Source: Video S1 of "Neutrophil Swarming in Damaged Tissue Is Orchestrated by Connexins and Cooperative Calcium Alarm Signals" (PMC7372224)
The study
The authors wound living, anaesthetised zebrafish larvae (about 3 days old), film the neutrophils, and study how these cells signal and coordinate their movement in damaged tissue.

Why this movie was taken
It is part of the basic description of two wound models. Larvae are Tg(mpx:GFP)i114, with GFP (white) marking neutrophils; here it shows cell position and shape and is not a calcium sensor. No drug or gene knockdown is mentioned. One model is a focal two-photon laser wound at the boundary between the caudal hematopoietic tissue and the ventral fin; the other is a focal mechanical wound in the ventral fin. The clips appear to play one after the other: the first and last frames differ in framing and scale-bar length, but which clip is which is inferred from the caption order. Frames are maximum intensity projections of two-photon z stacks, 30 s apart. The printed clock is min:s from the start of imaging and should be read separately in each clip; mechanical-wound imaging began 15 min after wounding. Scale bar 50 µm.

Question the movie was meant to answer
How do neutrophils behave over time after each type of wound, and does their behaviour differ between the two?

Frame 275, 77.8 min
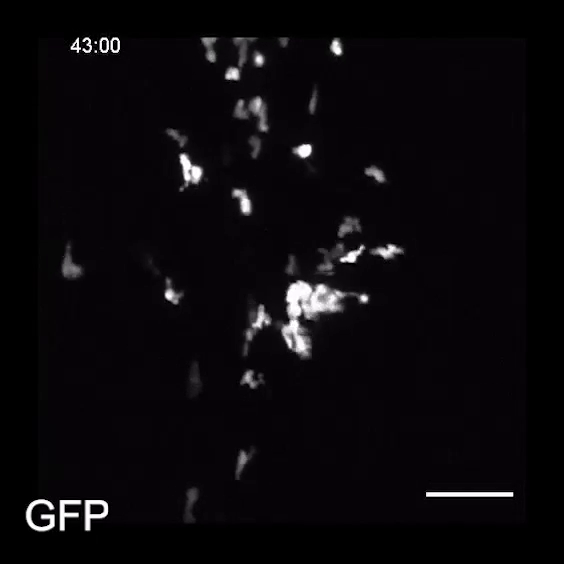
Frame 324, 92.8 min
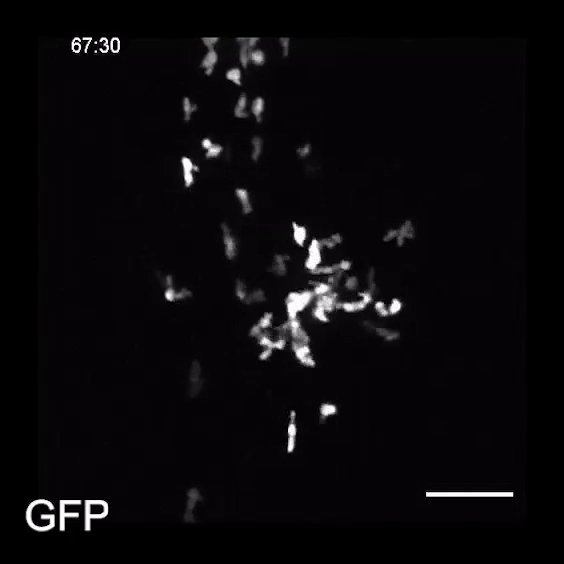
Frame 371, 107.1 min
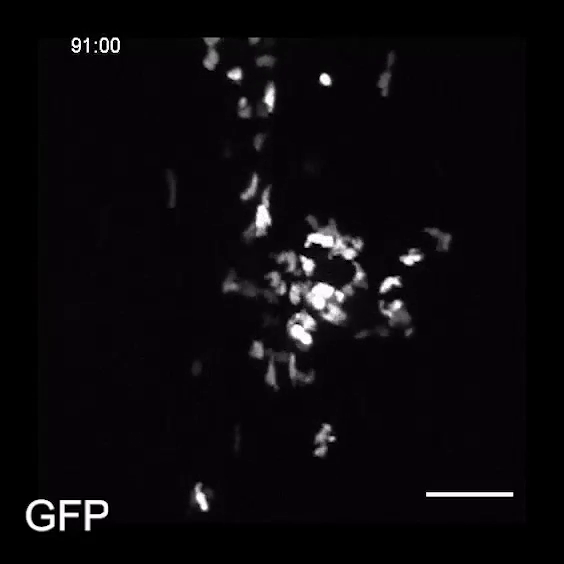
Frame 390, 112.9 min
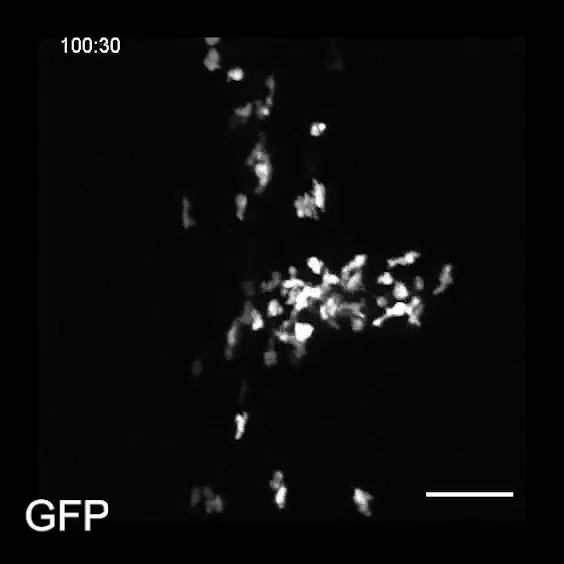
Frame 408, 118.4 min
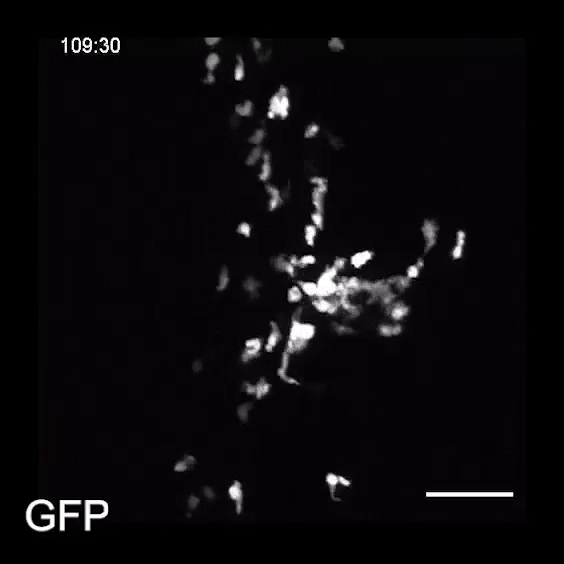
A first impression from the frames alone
Long-static neutrophils mobilise within about 10 min of each other, roughly 75-85 min after wounding. Seen: several well-separated neutrophils hold nearly fixed places for 45-60 min and then move in one short window. The bright round cell leaves from 60:00, the opposite-edge pair separates by 67:30, the opposite-edge cell with a faint process moves from about 69:30, and the elongated cell in the niche shifts by about 71:00. The cluster loosens at the same time (59:30-67:30), two cells leave its tail, and GFP-positive area starts its second rise. The notes treated these as separate events. Inference: their timing suggests a niche-wide permissive change, such as loss of Cxcl12/Cxcr4-type retention, a late chemokine wave or a change in flow, rather than a gradient reaching each cell. They do not all go to the wound, which fits release of retention better than attraction. Accumulated two-photon exposure or changing anaesthesia could also do it.

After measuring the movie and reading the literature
Resting neutrophils restart about 80 minutes after wounding
In one wounded fish larva, 12 of 18 immune cells that had been sitting still near a fin cut set off again within the same 20 minutes, roughly 75-95 minutes after the cut; why they did so is untested.

The test that would decide the cause could not be run: no unwounded, identically mounted larva was available within the call limit, and nothing here images a chemokine, a receptor or blood flow. What follows separates what is seen from what is guessed.

Seen. In this mechanically wounded larva, neutrophils in and around the caudal hematopoietic tissue (CHT) move early, settle, stay nearly still, and restart. Turnover in the upper field falls from 0.54 to 0.07 by 30-35 min on the clock, then rises from 0.20 to 0.43 between 55-60 and 60-65 min, and on to 0.62. Of 18 settled objects away from the cluster, 9 left at 60-73.5 min and 12 at 60-80 min; 1 left before 55 min, or 4 at a looser cut. A constant departure rate is rejected. Tight synchrony is not shown: the onsets do not beat a fitted exponential. The window is 20 min rather than 10, and the cluster loosens gradually from earlier instead of in step.

Artefacts do not explain it. Cells that stay do not shift, background is constant, and fin turnover is the same across 60:00, so the frame interval did not change. A brief gap at 60:00 is possible. Two-photon damage is unlikely, because Figure S1E appears to show this clip at 45:00 and its legend says spinning-disk.

Repeat. One of one other untreated mechanical larva shows low CHT turnover to 60 min and a threefold rise by 100-110 min, more gradual than here and without cell tracking. A laser larva followed to 80 min restarts weakly or not at all. Drug-treated mechanical larvae show no clear pause.

Interpretation. Fin and near-cluster cells re-accelerate before CHT cells, and CHT-region motion becomes more wound-directed at 60-82 min. This leans towards a second recruitment wave (50%). The support is thin: radial means are about two standard errors or less, individual destinations are unknown, and onset is not ordered by distance. Recovery from mounting or anaesthesia (28%) and loss of retention (12%) remain open. The first reader's retention idea is therefore neither shown nor excluded.

In print. The source paper already plots the population dip and recovery: Figure S1H, 14 mechanical larvae, lowest near 55 min after wounding, recovered near 80 min. This larva may be among them. Later CHT supply is known on an hour scale (PMC7604347). What remains new is modest: in one larva, the dip includes real stopping of CHT cells and a fairly abrupt rise in departures. Filming unwounded larvae for two hours, and starting imaging late, would test it.

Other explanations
1. Recovery from mounting, anaesthesia, temperature or flow change, 28%. For: affects the whole field; larvae are mounted in 1% agarose straight after wounding under E3 with MS-222, so a 14-larva average shares it; a laser larva also quietens over 60 min. Against: fin and peri-cluster cells restart before CHT cells; the laser larva followed to 80 min barely restarts. Not tested directly.

2. Niche-wide loss of retention (Cxcl12/Cxcr4 type), 12%. For: no distance ordering; far-side cells included. Against: fin cells outside the niche also pause and restart; mean motion is weakly wound-directed. Individual destinations unknown, so not excluded.

3. Accumulated two-photon exposure, under 5%. The Figure S1E legend calls its mechanical image spinning-disk, and it matches frame 279 of this clip; the video caption says two-photon. Spinning-disk light exposure is not excluded.

4. Splice, drift or interval change, under 5%; a short gap at 60:00 is possible.

5. Independent cells with random waiting times, under 5% for a constant rate. Independent cells that share a slow rise in departure rate are not excluded. Selecting cells still at 26-34 min adds to the apparent pause.

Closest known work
Nearest: PMC7372224 (source, opened in passages): Figure S1H has the population dip and recovery. Left as new: per-cell stop and departure times in the CHT of one larva, and that cells really stop.

PMC6856356 (opened in passages): same wound site, mobilisation from the CHT with Cxcr1 internalisation, Cxcr2 sustaining motility and dispersal; no CHT-wide pause and restart in the passages read.

PMC7604347 (opened in passages): local cells first, CHT cells later; CHT neutrophils depleted 6-24 h after tail injury; no minute-scale onset times in the passages read.

PMC6684839 and PMC5470028: not opened, search openings only; Cxcl12/Cxcr4 retention, and Cxcl8b/Cxcr2 in entry to blood.

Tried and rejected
Tight synchrony: not distinguished from an exponential (p about 0.10-0.13). Onsets ordered by distance or height: no. Interval change or splice as sole cause: no. Cluster loosening in the same window: no, gradual. Destinations of departing cells: tracks too fragmented, 4 of 17 usable. Carbenoxolone clips: too noisy. Unwounded comparison: mmc6 could not be opened (call limit). Other clips in mmc5 and mmc7 (ionophore, EGTA, laser controls, cx43) and mmc3 were not measured. Six searches showed no synchronous CHT restart in titles or openings.

